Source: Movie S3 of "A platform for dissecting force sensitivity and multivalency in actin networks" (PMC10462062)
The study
The authors build a cell-free system from purified proteins to study how myosin forces affect actin-binding proteins. They make linkers from capping protein, which binds the barbed (plus) end of actin filaments, intended to join two filaments. One version, CPC-DNA, comes in two halves with complementary DNA handles.

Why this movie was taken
It tests one half, half-CPC-DNA 2 (mouse capping protein, HaloTag adapter and DNA), without its partner. Chicken muscle actin filaments are placed on glass carrying immobilised human myosin-5, a plus-end-directed motor, in a gliding filament assay. Both panels show the same field by TIRF microscopy: left, half-CPC-DNA 2 (cyan, HaloTag dye); right, F-actin (black on a light background, fluorescent phalloidin). The printed clock runs from 00:00 to 03:02, apparently min:s. The methods give one image every 2 s, but the file has 184 frames, so the interval per frame is unsure and some frames are repeats. Scale bar 10 µm.

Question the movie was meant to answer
How does half-CPC-DNA 2 behave on its own in a gliding assay, and how do its spots relate in position and movement to the actin filaments?

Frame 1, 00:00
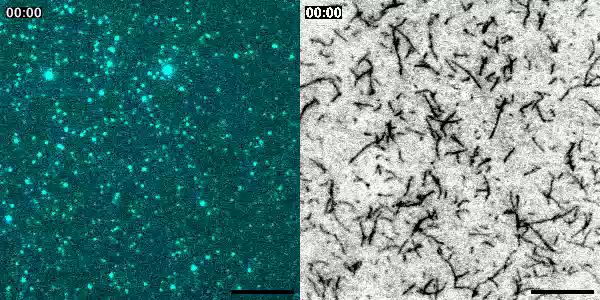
Myosin-5 motors fixed to the glass hold actin filaments in this cell-free assay. Each motor steps toward a filament's barbed end using ATP, but because it cannot move, the filament should instead glide with its pointed end leading and its barbed end trailing. Phalloidin both labels the filaments and stabilises them, so position should change through transport far more than through growth or shrinkage. Half-CPC-DNA 2 carries capping protein, which binds barbed ends tightly in other work; a bound molecule should therefore ride at the rear tip. Lacking the complementary DNA half, it should not join two filaments, making this a control for the full linker.

At the start, the filaments lie in all directions, mostly a few micrometres long, some bent and many crossing or clumped. These crossings need not mean linkage, since dense filaments landing at random also overlap. Half-CPC-DNA 2 forms many discrete spots of unequal brightness; the few very bright ones are probably aggregates, and others may be stuck to the glass without actin. One still frame shows neither gliding nor filament polarity, so the test is whether spots travel with filaments, and at which end.

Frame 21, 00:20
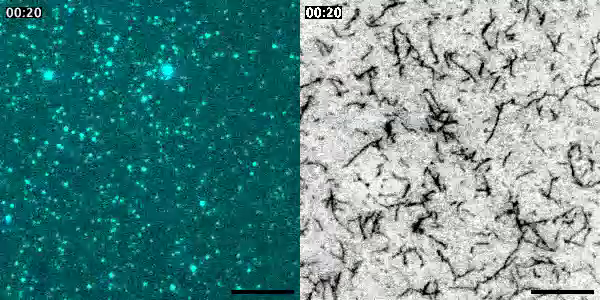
Myosin-5 passes from holding the filaments to pushing them in this interval. Until about 00:10 almost every filament keeps its place and shape. Movement becomes clear between about 00:12 and 00:20, though image smearing at 00:12 blurs the exact onset. Such a joint start suggests that ATP reached motors locked on actin in rigor, but the frames do not show any addition.

The response is uneven. The straight filament to the right of the central clump slides about 1 µm along its own axis. Other filaments become wavy, one curls into a hook at one end while its other end stays put, and some at the right edge form a loop. Motors pushing a filament that is held at one point would buckle it like this. The central clump hardly moves.

The brightest half-CPC-DNA 2 spots stay fixed, consistent with glass-bound aggregates. A second, dimmer population starts to move when the filaments do. One sits on the upper end of the sliding straight filament and advances with it, actin ahead and none behind; another does the same on the long diagonal filament left of the clump. Since myosin-5 makes the barbed end trail, these molecules are riding barbed ends.

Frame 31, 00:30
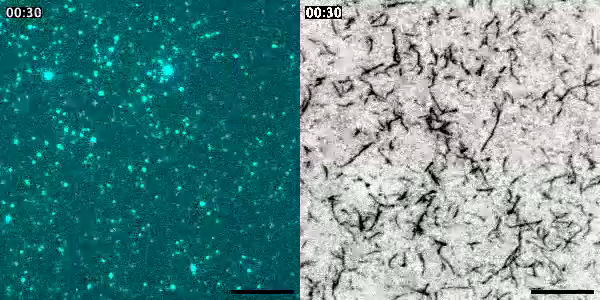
Myosin-5 now drives movement across most of the field, and individual filaments respond according to how they are held. The motion is gradual from 00:20 to 00:30, with no sudden burst. Next to the central clump, the hooked filament unbends into a straight rod by about 00:26, and a compact knot beside it opens into an arch. This is what would be expected if stored bends relax as motors pull slack filament along or a stuck point lets go. The loop at the right edge loosens, and the long chain below it looks more broken up by 00:30, through overlapping filaments sliding apart or motor-driven breakage.

The straight filament right of the clump glides freely: its half-CPC-DNA 2 spot at the rear and its leading tip both advance by about 1.3 to 1.5 µm. The long diagonal filament left of the clump is partly held, because its rear spot advances about 1.5 µm while its tip gains only about 0.5 µm.

Across the field, dozens of dimmer half-CPC-DNA 2 spots move at about 0.13 µm/s, most with actin ahead of them, as trailing barbed-end riders should. That is slower than the 0.38 µm/s reported for myosin-5B gliding [PMC6054644]; limited ATP or dragging motors could explain it. The brightest spots remain fixed.

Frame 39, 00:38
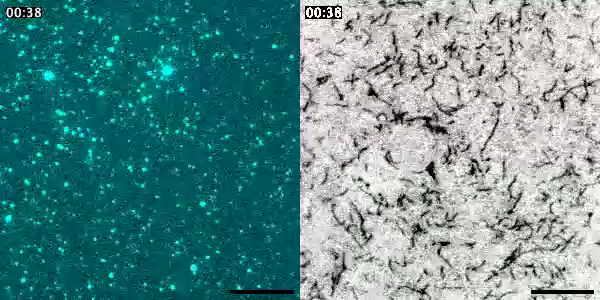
Myosin-5 keeps redistributing actin, and the pushing now reshapes tangles as well as single filaments. The open, spiky central clump packs tighter by about 00:34, then draws out into a band reaching the arch beside it by 00:38, while a curved filament on its upper side separates. Motors pulling entangled filaments in different directions could produce both; this needs no linker, and half-CPC-DNA 2 has no partner here.

The long diagonal filament left of the clump foreshortens as the spot on its trailing end keeps advancing, about 1 µm by 00:36, while its leading tip has almost stopped; by 00:38 it kinks. Buckling against a held front is likely, though breakage near the tip is possible. In other work, myosin-5 also buckled filaments anchored by their pointed ends [PMC11343212]. The straight filament to the clump's right meets the same fate more slowly: its rear spot moves on by about 1.2 µm, but from about 00:34 its leading tip stalls.

Most moving half-CPC-DNA 2 spots, at about 0.15 µm/s, again have actin ahead of them, so barbed-end riding is now visible on many filaments. The brightest spots remain fixed.

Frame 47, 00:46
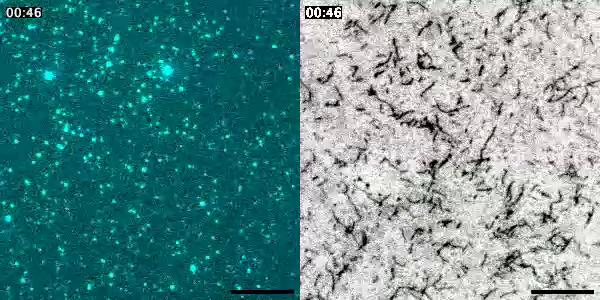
Myosin-5 keeps pulling tangled actin apart, and the compact masses now open into thin, branching chains. The central band loosens steadily: from about 00:40 a fine curved filament bridges it to a dense knot on its upper-left side, and by 00:44 to 00:46 the band is thinner and frayed at both ends. That knot stays put, so it is probably anchored. The wedge-shaped knot below the band stretches into a strand as another filament comes to lie against it. Motors drawing filaments along different polarities would do this, and the chains probably hold by overlap and entanglement, since this half-linker has no partner. At the right edge, the looped chain separates into short, roughly parallel filaments.

The straight filament beside the band shortens from its upper end, where its half-CPC-DNA 2 spot advances a further 1.5 µm, while its lower, leading end runs into a dense cluster by about 00:42 to 00:46. The spot marks the barbed end being pushed up against a front that no longer gives way.

The brightest half-CPC-DNA 2 spots remain fixed, whereas most of the moving ones have actin on their leading side and little behind, at about 0.14 µm/s.

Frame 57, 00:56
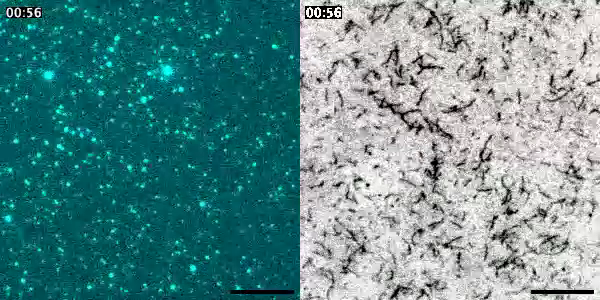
Myosin-5 now draws the entangled actin out along its length and lets single filaments escape. The central band straightens into a branching chain, while the dense knot at its upper-left end thins out between about 00:52 and 00:56, so my earlier "probably anchored" held only for a time. A short filament under the band moves down by roughly 1 µm from 00:50 and joins the wedge-shaped mass below, which has first compacted and then become a narrow upright strand, separate from the band. Motors pulling filaments of mixed polarity past one another would explain this without any linker.

The straight filament to the right now buckles. Its upper end, with the half-CPC-DNA 2 spot still on it, advances about 1.4 µm in 10 s, or 0.14 µm/s, while the front stays in its cluster, and by 00:54 the part in between bends into a loop. Motors pushing a filament toward a stuck pointed end would do this, and the spot confirms that the moving end is the barbed one. Capping protein therefore holds on while the filament is driven and bent.

The brightest half-CPC-DNA 2 spots and many moderate ones stay fixed, probably bound to glass; most moving ones lead back to a filament's rear tip.

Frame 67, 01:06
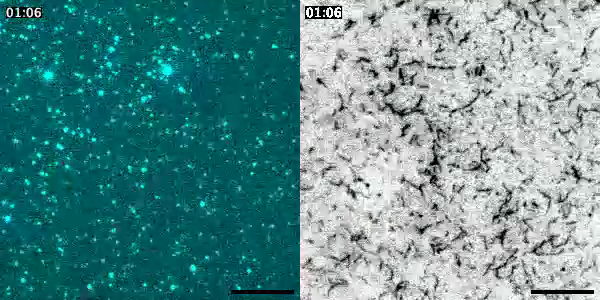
Myosin-5 is now re-sorting the tangles, so filaments leave one chain and join another. Between 00:58 and 01:00 the central chain thins at its middle and frays. Its lower end then turns downward and, by 01:02 to 01:04, meets the upright strand below, so the separation I noted earlier was temporary. The upper part bends into a cup with the side branch as one wall. Motors pushing overlapping filaments in different directions could exchange contacts this way, without a linker. Above the chain, a thin filament reaches about 2 to 3 µm further right, probably by gliding out of its cluster.

The straight filament to the right collapses into a short tangle near its old lower end. Its half-CPC-DNA 2 spot follows the rear tip about 2 µm further in, which favours a whole filament driven onto a stuck front over simple breakage. Nearby, another spot trails a short filament that glides about 2 µm and turns as it goes.

The brightest half-CPC-DNA 2 spots and a row of moderate ones left of the chain hold still while actin rearranges. The row has little obvious actin beneath it, strengthening the case for glass binding. The sample is therefore a mixture of stuck molecules and barbed-end riders.

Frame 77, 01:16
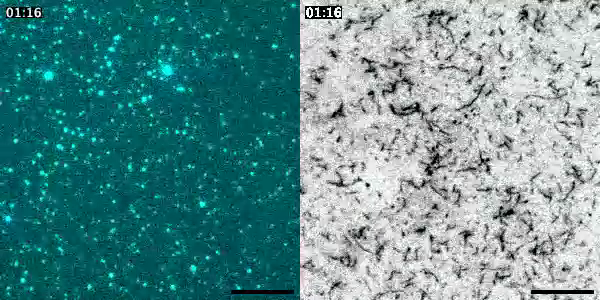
Myosin-5 is now shearing the central chain apart, leaving short clumps joined by thin strands. Up to about 01:10, the cup's two sides draw in and it becomes a short, thick trough that then largely keeps its place. Below it, the junction with the upright strand frays into fine filaments between 01:08 and 01:16, while the strand's lower part gathers into a spiky knot. Filaments pushed in opposing directions would jam at crossings and thin out between them, without any linker.

Above the cup, the small open loop collapses into a knot by about 01:08, then joins its neighbour as a wavy arch by 01:16. Filaments thus still escape and recombine. The leading tip of a long thin filament near the right edge reaches about 2 µm further inward by 01:16, probably by gliding.

The brightest half-CPC-DNA 2 spots and most of the row left of the chain stay fixed as actin rearranges. Down and left of the chain, by contrast, a spot on the lower end of a thick filament moves about 2.3 µm with it, actin always on the leading side. Its path bends as the filament turns, as expected of a molecule fixed to a trailing barbed end.

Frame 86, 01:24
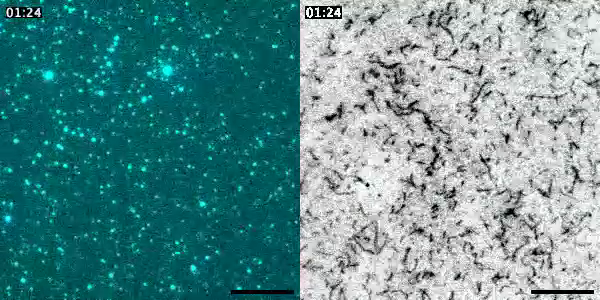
Myosin-5 keeps sliding filaments within and between tangles, and part of the thinning I called shearing apart now reverses. From 01:18 the thick trough resolves into two roughly parallel strands, and by 01:22 to 01:24 the thin link from its right end has thickened into a diagonal bundle. Filaments probably slid along or gathered beside it; overlap and crowding could hold such a bundle without a linker. Below, the spiky knot loosens into an arc at 01:22 and then a straighter strand, while its lower branch breaks up.

The wavy arch above proves short-lived, coming apart by 01:20 and regrouping into a compact clump. The star-shaped cluster to the chain's right scatters by about 01:22. Further down and left, thin filaments spread into an open triangle roughly 5 µm across, perhaps bowed or splayed between held points.

The brightest half-CPC-DNA 2 spots stay fixed through this turnover. Left of the chain, a dim spot trails a short isolated filament for about 1.3 µm, rod ahead and bare glass behind in every frame: a clear view of barbed-end riding outside the tangles. Such rods keep gliding while the tangles stall, so crowding rather than capping seems to hold the latter.

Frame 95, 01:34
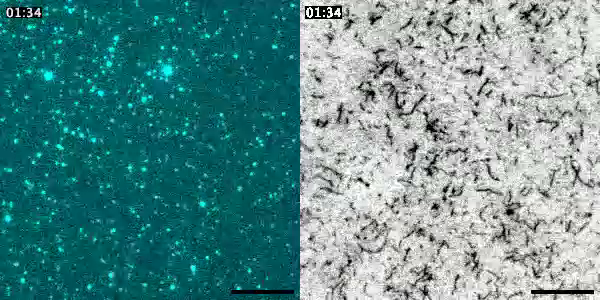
Myosin-5 now breaks the central chain into separate clusters, so the diagonal bundle that thickened in the last interval does not last. The two parallel strands to its upper left draw apart from 01:28, and by 01:34 they form a U-shaped cup no longer visibly joined to the bundle. The bundle shortens into a spiky knot from about 01:32. Below it, a compact clump draws out into a thin strand by 01:34. Filaments of mixed polarity, pushed past one another until their overlap runs out, would separate like this. The easy parting fits contacts without a durable linker, though it cannot exclude weak ones.

The open triangle at lower left rounds into a bowed cup by 01:28 and stays in place, which suggests filaments bent between held points. The long thin filament near the right edge, which had glided inward, barely moves now, so it is probably held.

The brightest half-CPC-DNA 2 spots and most of the row left of the chain stay fixed while this actin rearranges. Just left of the cup, a spot at the lower end of a thin filament follows it upward by about 1.4 µm toward a knot, so a barbed-end rider can be seen delivering its filament, pointed end first, into a cluster.

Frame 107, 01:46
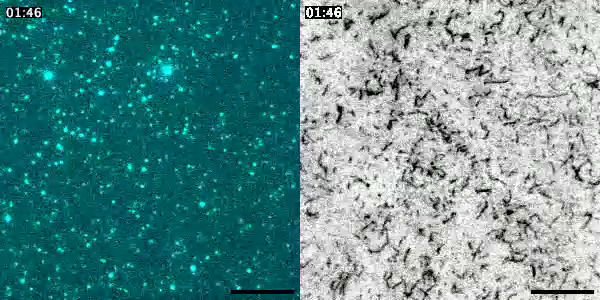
Myosin-5 now draws the spiky knot out again, so the break-up of the central chain was reversible. From 01:36 to 01:44 the knot lengthens diagonally from about 4 to 9 µm, mostly after 01:38. That is several times faster than the 0.14 µm/s at which half-CPC-DNA 2 spots travel on single filaments, so sliding alone falls short and recruitment of nearby filaments must contribute. By 01:46 the bundle is fraying into short, offset filaments, as expected if overlap, not a durable linker, holds it.

The U-shaped cup opens as its left arm straightens and lines up with filaments above, while its right arm separates by about 01:40. Its thin base reaches toward the bundle by 01:42 to 01:44, so the separation I described was temporary. To its left, a compact cluster loosens into a partly open ring.

The brightest half-CPC-DNA 2 spots and most of the row stay fixed. Others ride: low and left of the chain, a spot at the lower tip of a curved filament follows it upward for about 2 µm, and another trails a filament gliding down on the chain's upper right. In most scored cases the actin lies ahead, which marks the carried end as barbed.

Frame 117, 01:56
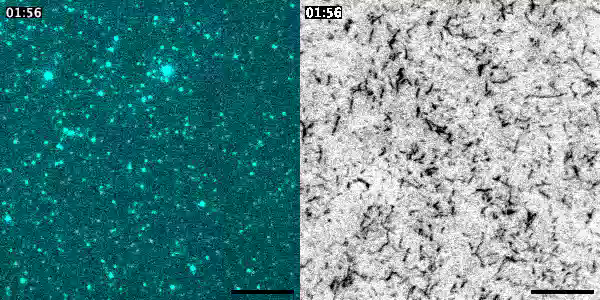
Myosin-5 keeps working the central bundle apart, and the frayed end I described at 01:46 is now lost from it. The lower filaments separate by about 01:50 to 01:52, leaving a denser bundle about 5 to 6 µm long, down from roughly 9. Above it, a V-shaped pair becomes a Y and extends down to meet the bundle around 01:50 to 01:52, but a gap opens again by 01:56. Such brief contacts fit filaments sliding past one another and separating when their overlap ends, without a durable linker.

To the left, the partly open ring collapses around 01:50, then spreads into a branched strand. The bowed cup at lower left loosens into thin crossing filaments by 01:54, so its restraint was probably temporary.

The brightest half-CPC-DNA 2 spots and the row left of the chain stay fixed. A mobile spot travels about 2.4 µm along the collapsing ring, but overlapping actin hides which filament it belongs to. Low and left of the chain the case is plainer: the spot at the lower tip of the curved filament moves a further 2 µm with that filament ahead of it, a barbed-end rider that stays attached while its filament turns.

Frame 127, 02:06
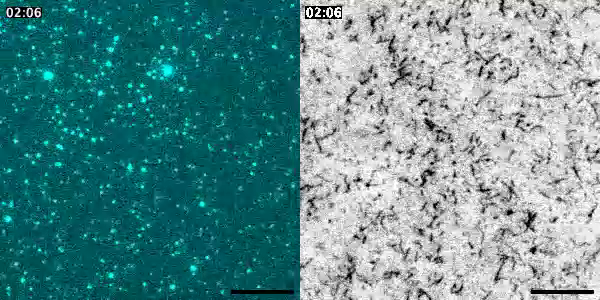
Myosin-5 keeps dispersing actin, so the remaining masses loosen into shorter, more scattered filaments. The dense clump right of the upper chain separates into individual rods by about 02:00, then forms a thin, open branching pattern by 02:04. The central bundle hardly travels: it becomes slender and frayed from 02:00 to 02:04, leaving a dense upper part about 4 µm long with a fading lower tail by 02:06. Above it, the three-armed cluster tightens into a knot around 02:00, then opens into splayed filaments. Opposed gliding and loss of overlap would explain this without a linker.

The small arc left of the bundle's lower end reduces to two dots by 02:02 to 02:04. Breakage is plausible, since motors strain bent actin, but separation of overlapping filaments or partial detachment is also possible.

The brightest half-CPC-DNA 2 spots and the row stay fixed. Mobile ones keep travelling at about 0.14 µm/s, most with actin ahead; one passes about 1.6 µm to the right of the splayed cluster and by 02:04 to 02:06 lies at the end of a filament there. Barbed-end transport therefore continues while the bundles themselves stay almost stationary.

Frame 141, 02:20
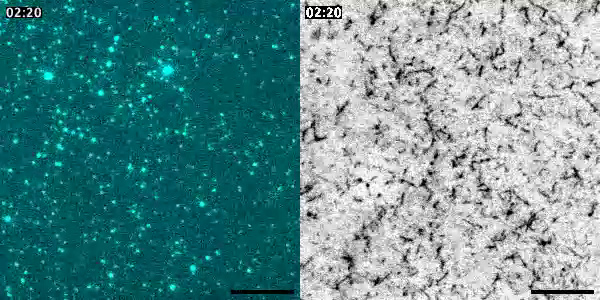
Myosin-5 keeps sliding filaments through their contacts, now drawing compact bundles into thin, branching lines. The central bundle's dense upper part slims from about 02:12 and by 02:18 joins the strand below in a beaded chain roughly 10 µm long; by 02:20 its middle is gapped again, while the upper end has gained a thin extension. Filaments meeting end to end or overlapping briefly, then being pushed on, would produce this without a linker.

Above it, the splayed cluster gathers into a knot with a curved arm that lengthens to about 5 µm by 02:18. A filament gliding out of the knot would explain the arm, although several aligned filaments could look the same. To the right, a loose ring of filaments closes into a diagonal strand around 02:12 to 02:14.

The brightest half-CPC-DNA 2 spots stay fixed. Left of the chain, a mobile spot advances about 2.7 µm, first trailing a short filament and then reaching a small knot around 02:18 to 02:20. It shows how barbed-end riders are carried into clusters by gliding, so a spot in a knot need not mean that the half-linker built it.

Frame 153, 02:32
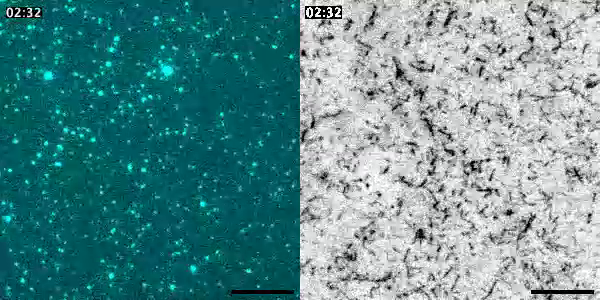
Myosin-5 keeps regrouping filaments locally, without drawing the field into one connected network. The beaded central chain splits into separate pieces. Its upper strand tilts and forks from about 02:26, while the branched filament below spreads into a thin arc by 02:30. To their right, short rods that stand roughly parallel at 02:24 meet as a small ring about 2 µm across by 02:28, which loosens by 02:32. Motors pushing short filaments into one another would produce such contacts, and they need no linker to form or break.

The curved arm above the chain parts from its knot by about 02:28 and lies beside it as a separate arc through 02:32, leaving the knot compact and upright. At lower left, the diagonal bundle disperses, while nearby actin packs into a dense knot by 02:30, perhaps jammed at a stuck point.

The brightest half-CPC-DNA 2 spots and most of the row stay fixed. Right of the knot, another spot sits on the rear end of a thick rod and moves about 2.4 µm with it, actin ahead throughout, before both enter a crowded patch. This is barbed-end riding, and the rod joins its neighbours by being pushed there.

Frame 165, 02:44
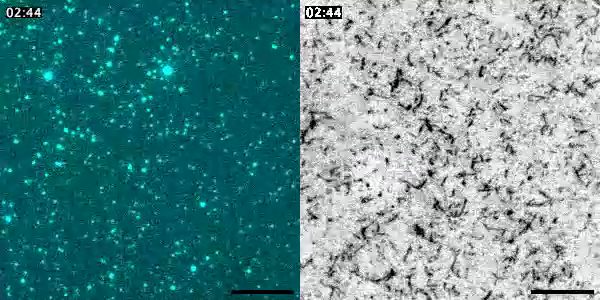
Myosin-5 keeps bending and regrouping filaments locally, and the chain above the centre now curls into a ring instead of spreading. The upright knot persists, but the filaments trailing from its lower end part by about 02:36 to 02:38, then enclose a space roughly 4 µm across by 02:40 and round into an open ring by 02:42 to 02:44. Short filaments pushed around a stuck knot, or bent against one another, could form this without a linker.

Just below, the forked strand opens into an angular bracket around 02:38 to 02:40, then gathers into a branched clump. The thin arc under it hooks by 02:36 and loses contact with the upright piece beside it, yet its base stays put, so it is probably held. The dense knot lower down also holds, supporting a stuck point.

The brightest half-CPC-DNA 2 spots stay fixed, and no matching ring of spots forms. A mobile spot passes the upper end of the branched clump and travels about 2.2 µm, with actin mostly on its leading side; dense overlap makes its filament harder to pick out than in the open. Barbed-end riding thus goes on beside structures that are held.

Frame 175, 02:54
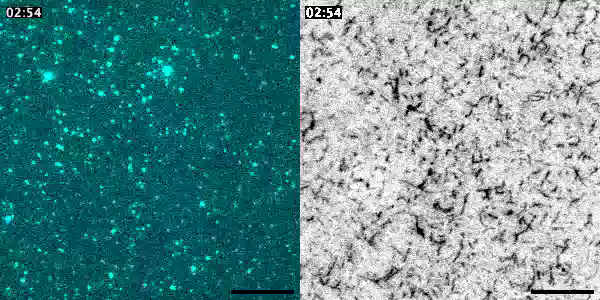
Myosin-5 now closes up the ring above the centre, so that structure lasted only a few seconds. Its right side draws in from about 02:46, leaving a hook by 02:48 to 02:50. The hook compacts into a spiky clump about 2 to 3 µm wide by 02:52 to 02:54, with a gap between it and the upright piece, which stays in place. Short filaments pushed against a stuck point would gather this way, and their parting from the upright piece again argues against a durable linker.

Just below, the branched clump draws out into a curved strand by 02:52, while short filaments to its right line up as an arch about 5 µm across, probably by chance meeting. The dense knot lower down lengthens at its base but barely travels, so part of it is still held.

The brightest half-CPC-DNA 2 spots stay fixed, and none follows the collapsing ring. Below the curved strand, a mobile spot creeps about 1 µm behind a short rod, a barbed-end rider on a slow filament. Many dim spots look more distinct at 02:54, but the sharper video refresh prevents reading this as new binding.

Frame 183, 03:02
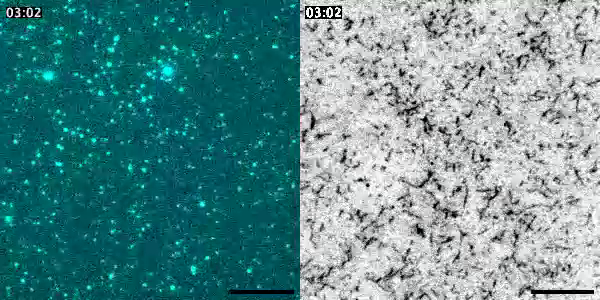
Myosin-5 keeps scattering the filaments to the end, and the arch I put down to a chance meeting comes apart. Its left side and top break up by about 02:58, and its right arm turns wavy by 03:00 and fades into short pieces by 03:02. Above the centre, the upright piece loosens from 02:56 into fine, oblique filaments, so its hold was only temporary. A small angular bracket further down barely changes, probably because inactive motors pin it.

Most actin now appears as rods of 1 to 2 µm, shorter than at the start. Motor-driven breakage of bent filaments probably contributes; in other gliding assays fragmentation lowers the mean length with time [PMC7948409]. Separation of overlaps and partial detachment could add to this, and low contrast hides thin filaments.

The brightest half-CPC-DNA 2 spots still stay fixed as actin moves around them, probably on glass. Dimmer ones still move at about 0.16 µm/s; one follows a short, bending rod for over 1 µm below the centre. With filaments this short and crowded, the actin ahead of a spot is harder to see than before. Contacts form and part without building a lasting network, as expected without the partner half, even though barbed ends carry the capping protein.

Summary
Glass-bound myosin-5 uses ATP to step toward barbed ends, so each filament glides with its pointed end leading and its barbed end trailing. Filaments lay nearly still until about 00:10, and movement was clear by 00:20, probably as motors left rigor, though ATP addition is not visible. From then on half-CPC-DNA 2 was of two kinds: fixed spots, including the brightest, and dimmer spots riding the rear tips of filaments at about 0.14 µm/s. The straight filament right of the central clump shows the rider best: its rear spot moved steadily from 00:12, the leading tip stalled from about 00:34, and the filament looped at 00:54 and collapsed into a tangle by about 01:02. The clump was drawn into a branching chain (00:46 to 00:56), split into clusters (01:34), regrew into a bundle of about 9 µm (01:44) and frayed by 01:56. A ring above the centre formed by 02:44 and collapsed by 02:54. At 03:02 most actin appeared as scattered rods of 1 to 2 µm, with no lasting network.

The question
The movie answers it. Alone, half-CPC-DNA 2 is a mixture of immobile and mobile spots. About 320 spots stay in place for at least nine tenths of the movie with almost no actin excess beneath them, so they are probably glass-bound. About 150 tracks cover more than 2 µm along smooth, often curved paths. Of the 126 that could be scored, 108 have actin ahead of the spot, extending 1 to 2 µm, and on average almost none behind; comparing the spots with actin from another time, or mirroring the spots, removes this relation. Since myosin-5 moves filaments with the barbed end trailing, the mobile half-linkers ride barbed ends, as capping protein should, and some stay on for over a minute. Half-CPC-DNA 1 in the companion movie shows the same pattern. Contacts between filaments part again (01:34, 01:46, 01:56), which argues against durable linking without the partner but cannot exclude weak links.

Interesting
First, filaments get shorter: the median traced piece falls from about 2.0 to 1.3 µm, mostly before about 01:20. In other gliding assays motors fragment actin [PMC7948409]. I am fairly sure of the shortening but unsure of the cause, since overlaps separate and thin filaments are faint. Each break would also create a barbed end without a cap. Measuring sparse filaments with and without ATP, and counting new rear tips without a spot, would test it.

Second, filaments buckle when the front stalls and the capped rear keeps coming, as on the straight filament at 00:54. In other work myosin-5 buckles filaments anchored at the pointed end [PMC11343212]. Inactive motors or jammed actin could be the anchor here; I am sure of the buckling, less of its cause. Removing inactive motors by actin affinity purification should reduce it.

Third, clusters repeatedly form, split and rejoin without the partner half, and capped filaments glide into them. Crowding and mixed polarity may suffice, giving a baseline that linker experiments must exceed. A spot inside a knot is therefore not evidence of a link. Comparing contact lifetimes with no capping protein, each half alone and both halves, at lower filament density, would test this.

